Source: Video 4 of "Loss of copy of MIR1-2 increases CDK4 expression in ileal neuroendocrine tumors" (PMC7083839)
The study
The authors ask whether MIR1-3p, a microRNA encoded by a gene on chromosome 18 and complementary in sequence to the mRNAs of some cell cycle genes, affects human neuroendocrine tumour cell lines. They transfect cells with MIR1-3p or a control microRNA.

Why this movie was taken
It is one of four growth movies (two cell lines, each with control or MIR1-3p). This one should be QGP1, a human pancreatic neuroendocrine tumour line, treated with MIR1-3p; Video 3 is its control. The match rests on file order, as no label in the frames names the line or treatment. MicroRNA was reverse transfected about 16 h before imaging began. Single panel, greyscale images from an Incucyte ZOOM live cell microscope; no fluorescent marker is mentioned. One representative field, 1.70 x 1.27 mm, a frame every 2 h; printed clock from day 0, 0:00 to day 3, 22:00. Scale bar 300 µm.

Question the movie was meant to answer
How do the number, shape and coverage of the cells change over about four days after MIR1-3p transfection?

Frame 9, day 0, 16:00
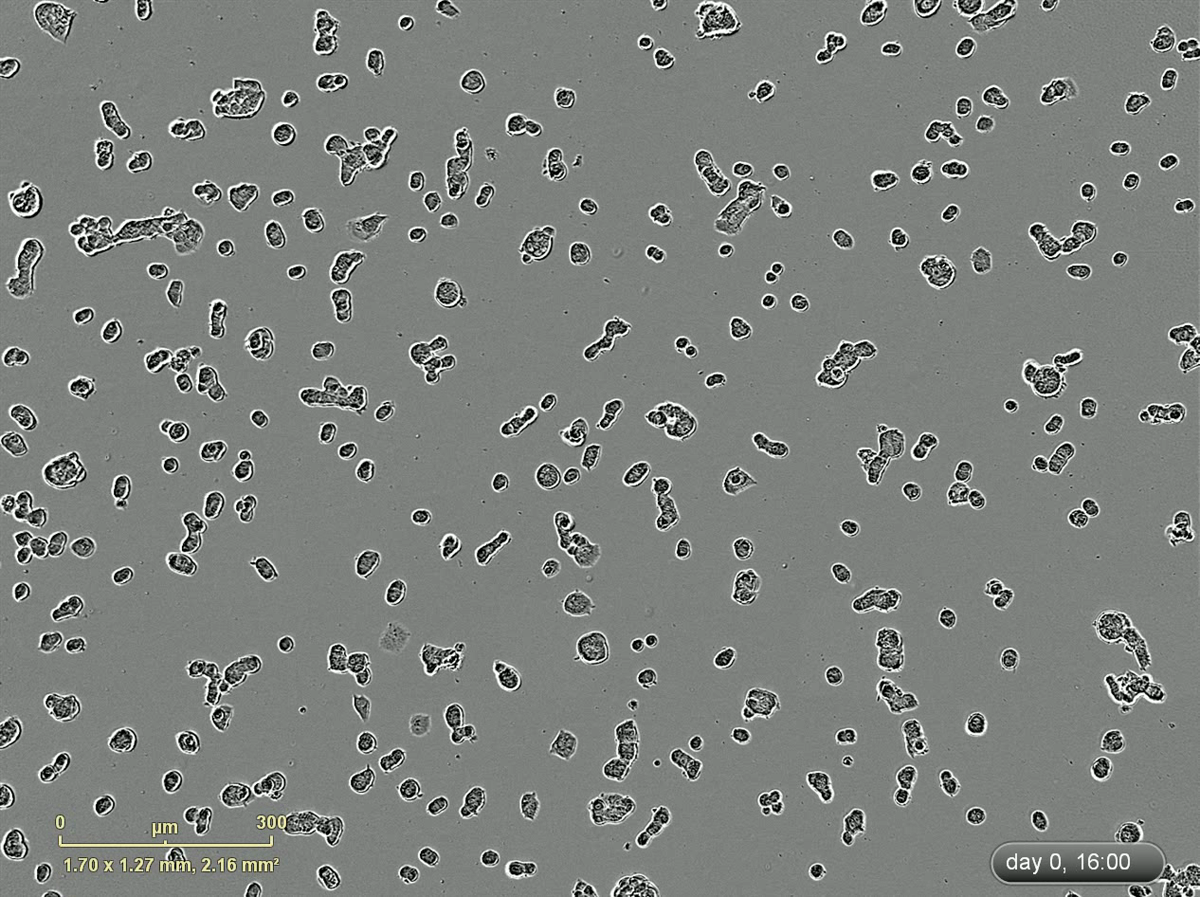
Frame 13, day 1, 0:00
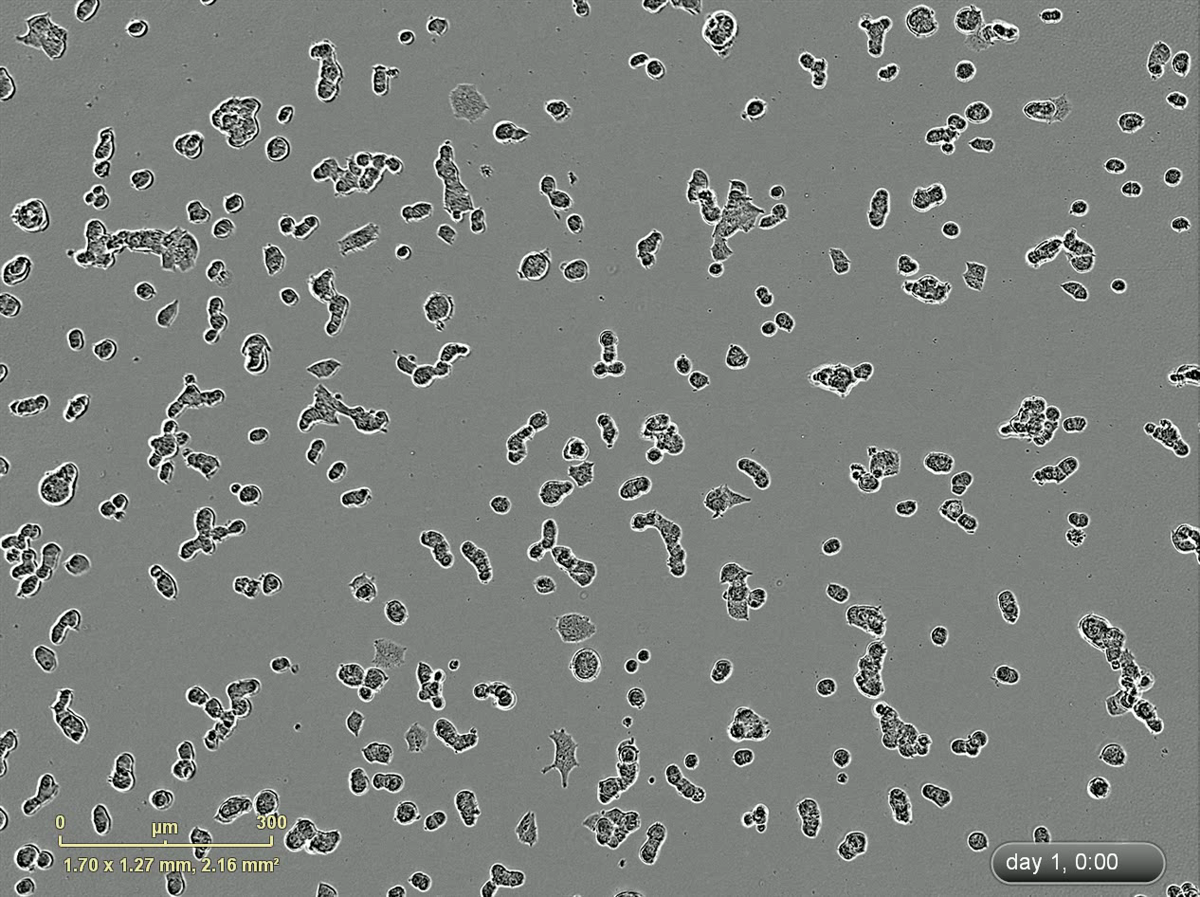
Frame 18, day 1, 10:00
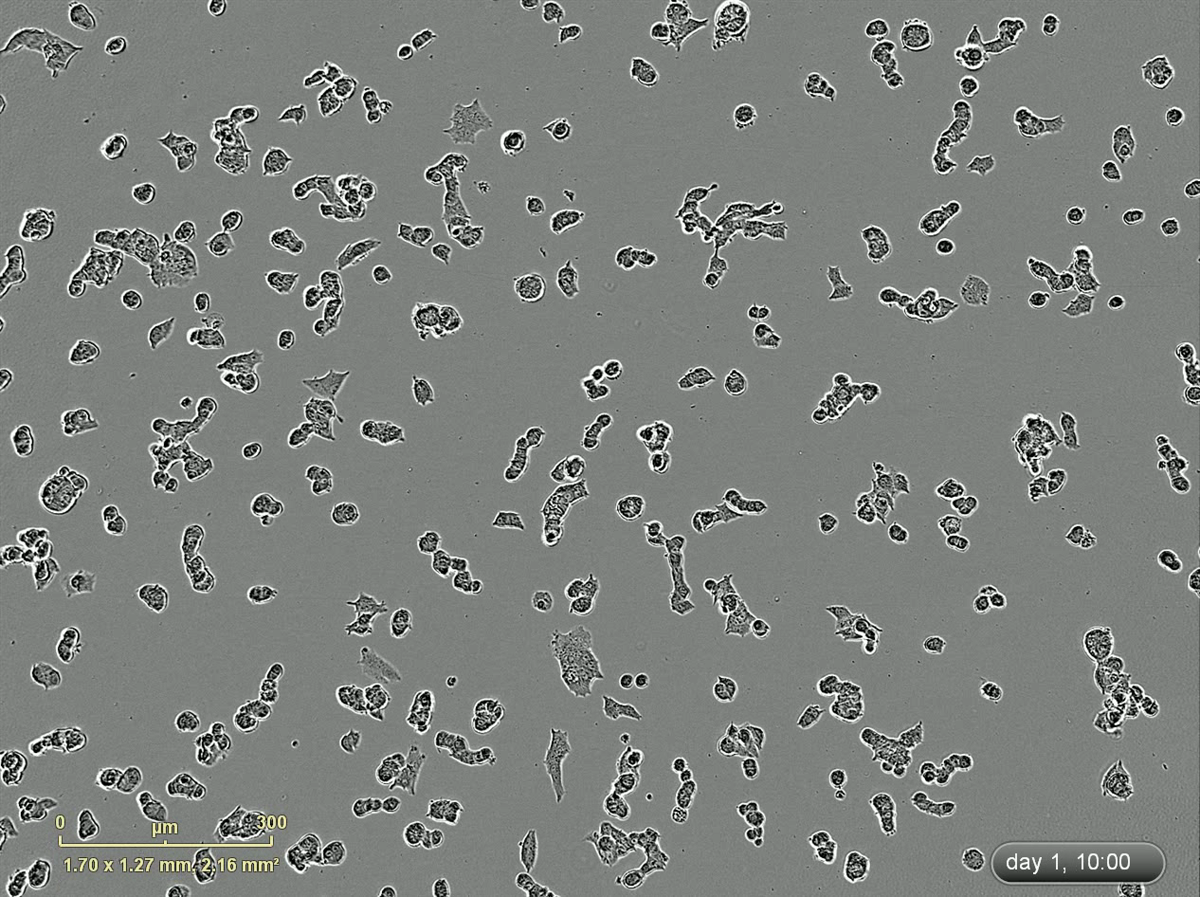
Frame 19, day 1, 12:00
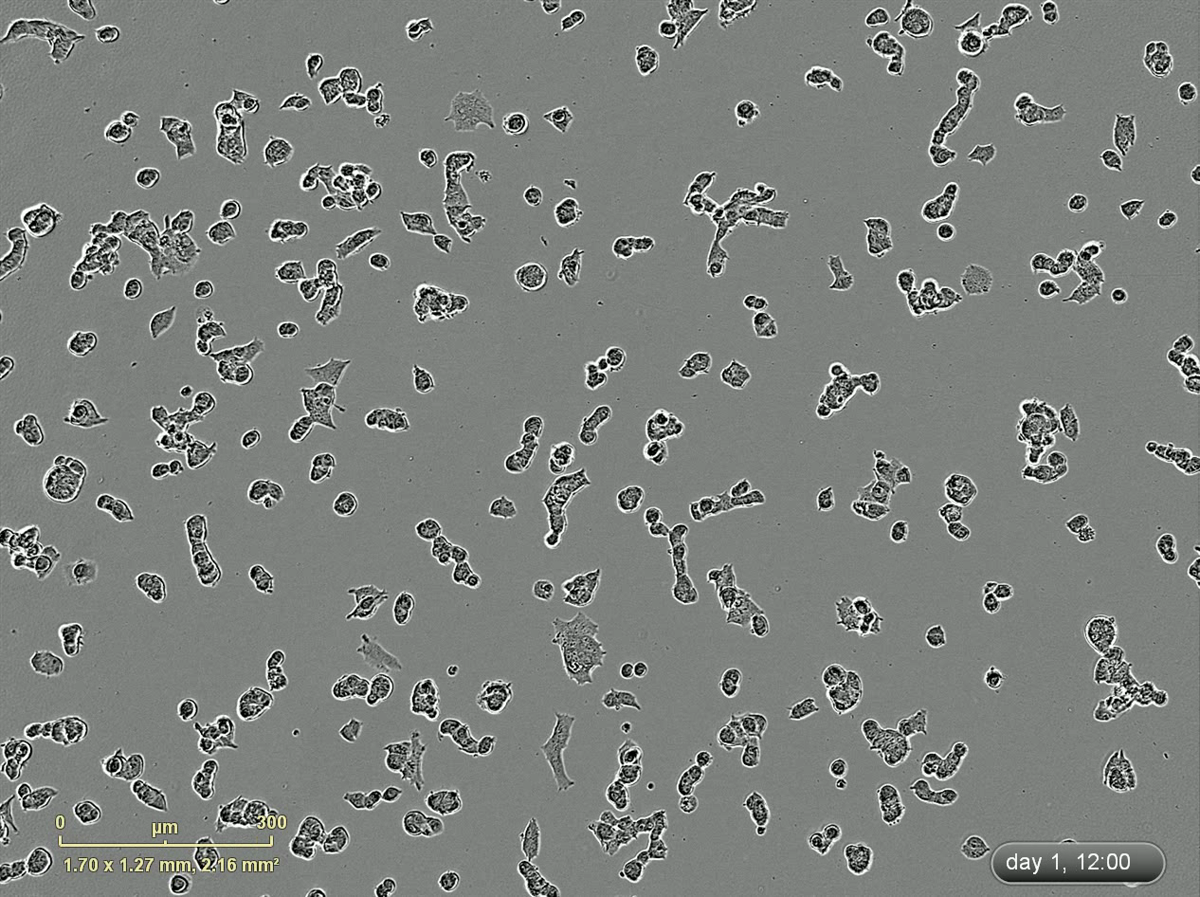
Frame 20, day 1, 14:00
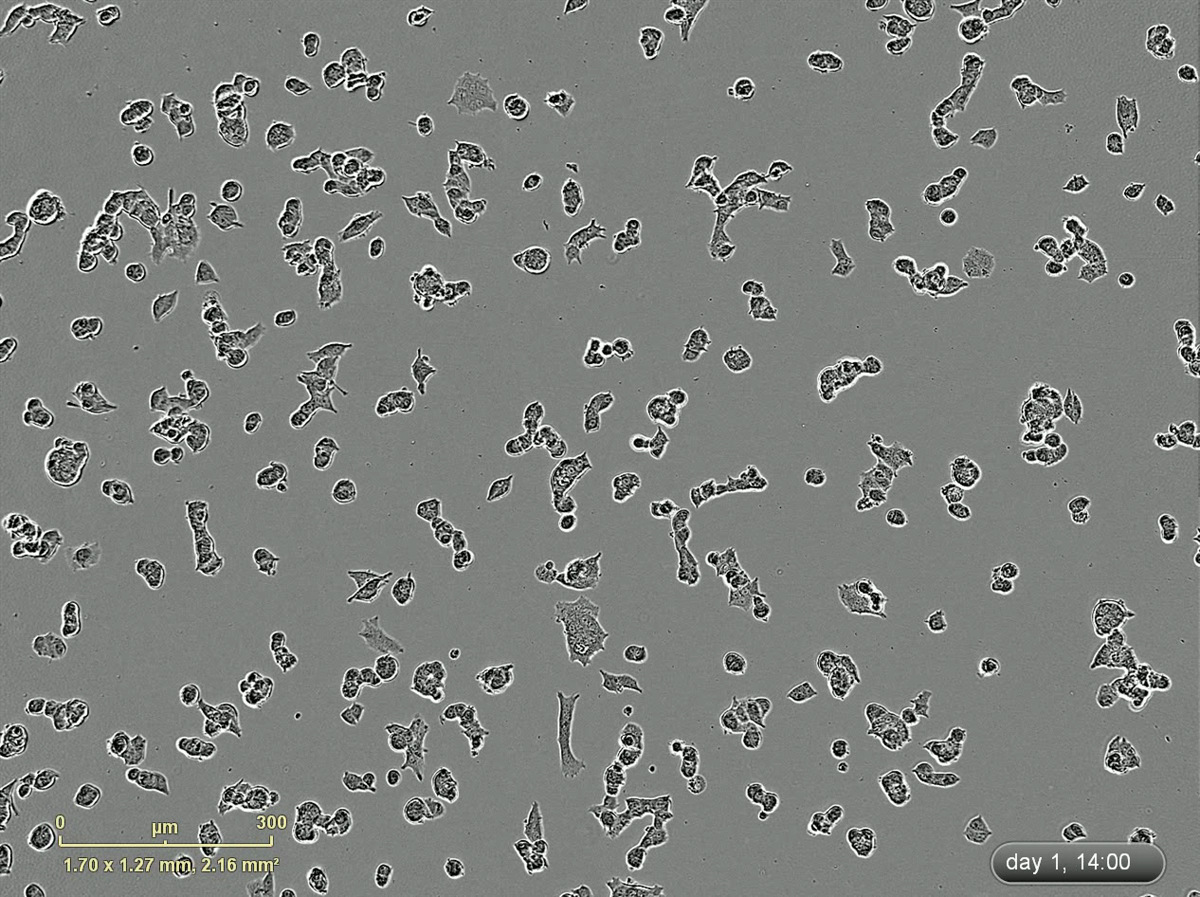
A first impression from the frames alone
The pointed, separate cell shape appears about a day and a half before the coverage gap becomes large. Stars, spindles and spiky groups are already visible at day 1, 0:00 (about 40 h after transfection), when the notes put coverage at 1.1 to 1.2 times its start, against 1.2 to 1.3 times in the control. The gap becomes large only after day 2, 14:00: treated cells reach 1.7 to 2 times by the end, control cells 2.3 to 2.9 times. If slower division left cells with too few sisters to cohere, the growth gap should come first or together with the shape change. The observed order favours an early effect on adhesion or cytoskeleton, with slower expansion following or running in parallel. The change is also unexpected in direction, because miR-1 has been linked elsewhere to repression of pro-mesenchymal factors such as Slug, which would predict smoother, more cohesive cells. A direct MIR1-3p effect is inference: there is one field per condition, starting density differs slightly, and the file identity rests on order.

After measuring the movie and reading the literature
Cells turn pointed; which came first is unproven
In one filmed field, pancreatic tumour cells given MIR1-3p become pointed and loosely grouped about 26 to 28 hours into the movie, a change the paper does not mention, but the paper's own plate-wide curves show growth already behind by about then or earlier, so the film cannot show that shape changed first.

What cannot be tested comes first. There is one QGP1 field per condition, with no nuclear count, no adhesion stain and no CDK4/6-inhibitor control. My count of divisions in isolated cells, scored with the condition hidden, found no significant difference (16-28 h: 2/18 treated v 6/18 control, p = 0.23). Cause and mechanism are therefore untested.

The shape change itself is seen. QGP1 cells given MIR1-3p begin as round singles and short chains, like the control, and become stars, spindles and ragged groups while control cells form smooth islands. On objects of matched size, boundary tips are 27/136 v 23/176 at frame 9, 35/121 v 32/155 at day 1, 0:00, and 47/112 v 22/136 at day 1, 4:00. Pooled frames separate at 26-28 h, with a slight unresolved rise at 22-24 h. The start given, frame 9, is too early. A stricter detector would put it later still. Starting density does not explain it: tiles of matched starting coverage still differ, 0.72 v 0.19 tips per object.

The coverage figures are right, and in this field the gap clears noise only around day 3, 0:00, and not at every later frame. But that lag does not date the slowing of growth, because one field cannot detect a 10-15% difference. The paper's plate-wide curves, read by eye, are already apart at 24 h (1.11 v 1.23 of the start) and perhaps at 14 h (1.03 v 1.09). Its cell cycle test finds 70% v 35.5% of QGP1 cells in G1 after a window equal to about 8-24 h of movie time. Arrested cells can keep enlarging, which would delay an area measure.

So the argument that shape comes first, and hence that adhesion is hit first, loses its premise. The reverse order is not proven either: growth was measured over many positions and shape in one, so shape could have an earlier start that I cannot resolve. I put growth slowing no later than shape at about 0.65.

The shape does not repeat in BON1 (0 of 1 treated movie), where the control is already pointed, so arrest, a parallel effect and a well effect all stay open. The source paper reports growth and G1 arrest, not shape. The nearest paper opened reports G1/G0 delay with elongation after a miR-206 mimic in rhabdomyosarcoma. What is left as new is an unreplicated shape change in one field of one neuroendocrine line.

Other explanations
1. Shape truly first, by an early adhesion or cytoskeletal effect: about 0.2. For: within the single field the tips separate before coverage does (a check v). Against: plate-wide growth and G1 data above. No adhesion or actin measure exists.
2. Shape is a result of G1 arrest: about 0.35. For: timing; palbociclib lowers E-cadherin and raises N-cadherin in pancreatic ductal lines in vitro. Against: BON1 also slows and shifts to G1 without gaining tips over its control, although BON1 control is already pointed, so this is a weak test; and PMC12539222 itself reports E-cadherin up in xenografts.
3. Parallel effect of MIR1-3p through other targets: about 0.3. Fits the timing and line dependence; no direct evidence.
4. Lower density: about 0.05. Tested and against: 0.72 v 0.19 tips per object at matched starting coverage. Later local contact was not matched well (only 3 treated tiles overlap, 0.66 v 0.19).
5. Well or transfection difference, or swapped files: about 0.1. Growth in the movies fits the Fig. 2D curves, so a swap is unlikely; a well effect on shape cannot be excluded.
Rival 1 concerns order; 2 to 5 concern cause and overlap with it.

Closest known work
Nearest: PMC2883695 (opened at search terms): miR-206 mimic, which shares the miR-1 seed (established knowledge; the source's Supplemental Table 1 predicts the same four cell cycle targets for both), gave G1/G0 delay, reduced growth and a more elongated phenotype in rhabdomyosarcoma lines. Same: growth delay with elongation. Differs: muscle-type cells with myogenic differentiation; no timing by live imaging in the passages read. Left as new: a pointed shape under MIR1-3p in a neuroendocrine line, in one field.
PMC12539222 (opened): palbociclib, E-cadherin down and N-cadherin up in pancreatic ductal lines; drug, not microRNA, and E-cadherin up in xenografts.
PMC10912267 (opened): CDK4/6-inhibited cells arrest but enlarge; explains lag, not shape.
PMC3238347 (opened): miR-1 with time-lapse gives apoptosis in nasopharyngeal cells; not pointed shape.
PMC4058022 (opened): microRNA shape screen in neuroblastoma; no match for miR-1 or miR-206.
PMC8004919 (opened): ribociclib in BON1 and QGP1; search words returned nothing, so uninformative.
PMC7140066: search result only. The miR-1 and Slug link of the first reader was not found in two searches.

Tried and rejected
First segmentation joined neighbours and hid tips; in it the curvature-free tip measure showed no early separation. A stricter tip detector missed clear tips and put separation later, near frame 21 (17 v 12 tips). Single-field window growth rates separate the conditions in no window, so they neither support nor exclude early slowing. First tracking strips lost and duplicated cells at a stage shift. Blinded division count excluded five ambiguous or duplicate rows and was not significant. Density matching at later coverage has only 3 treated tiles.

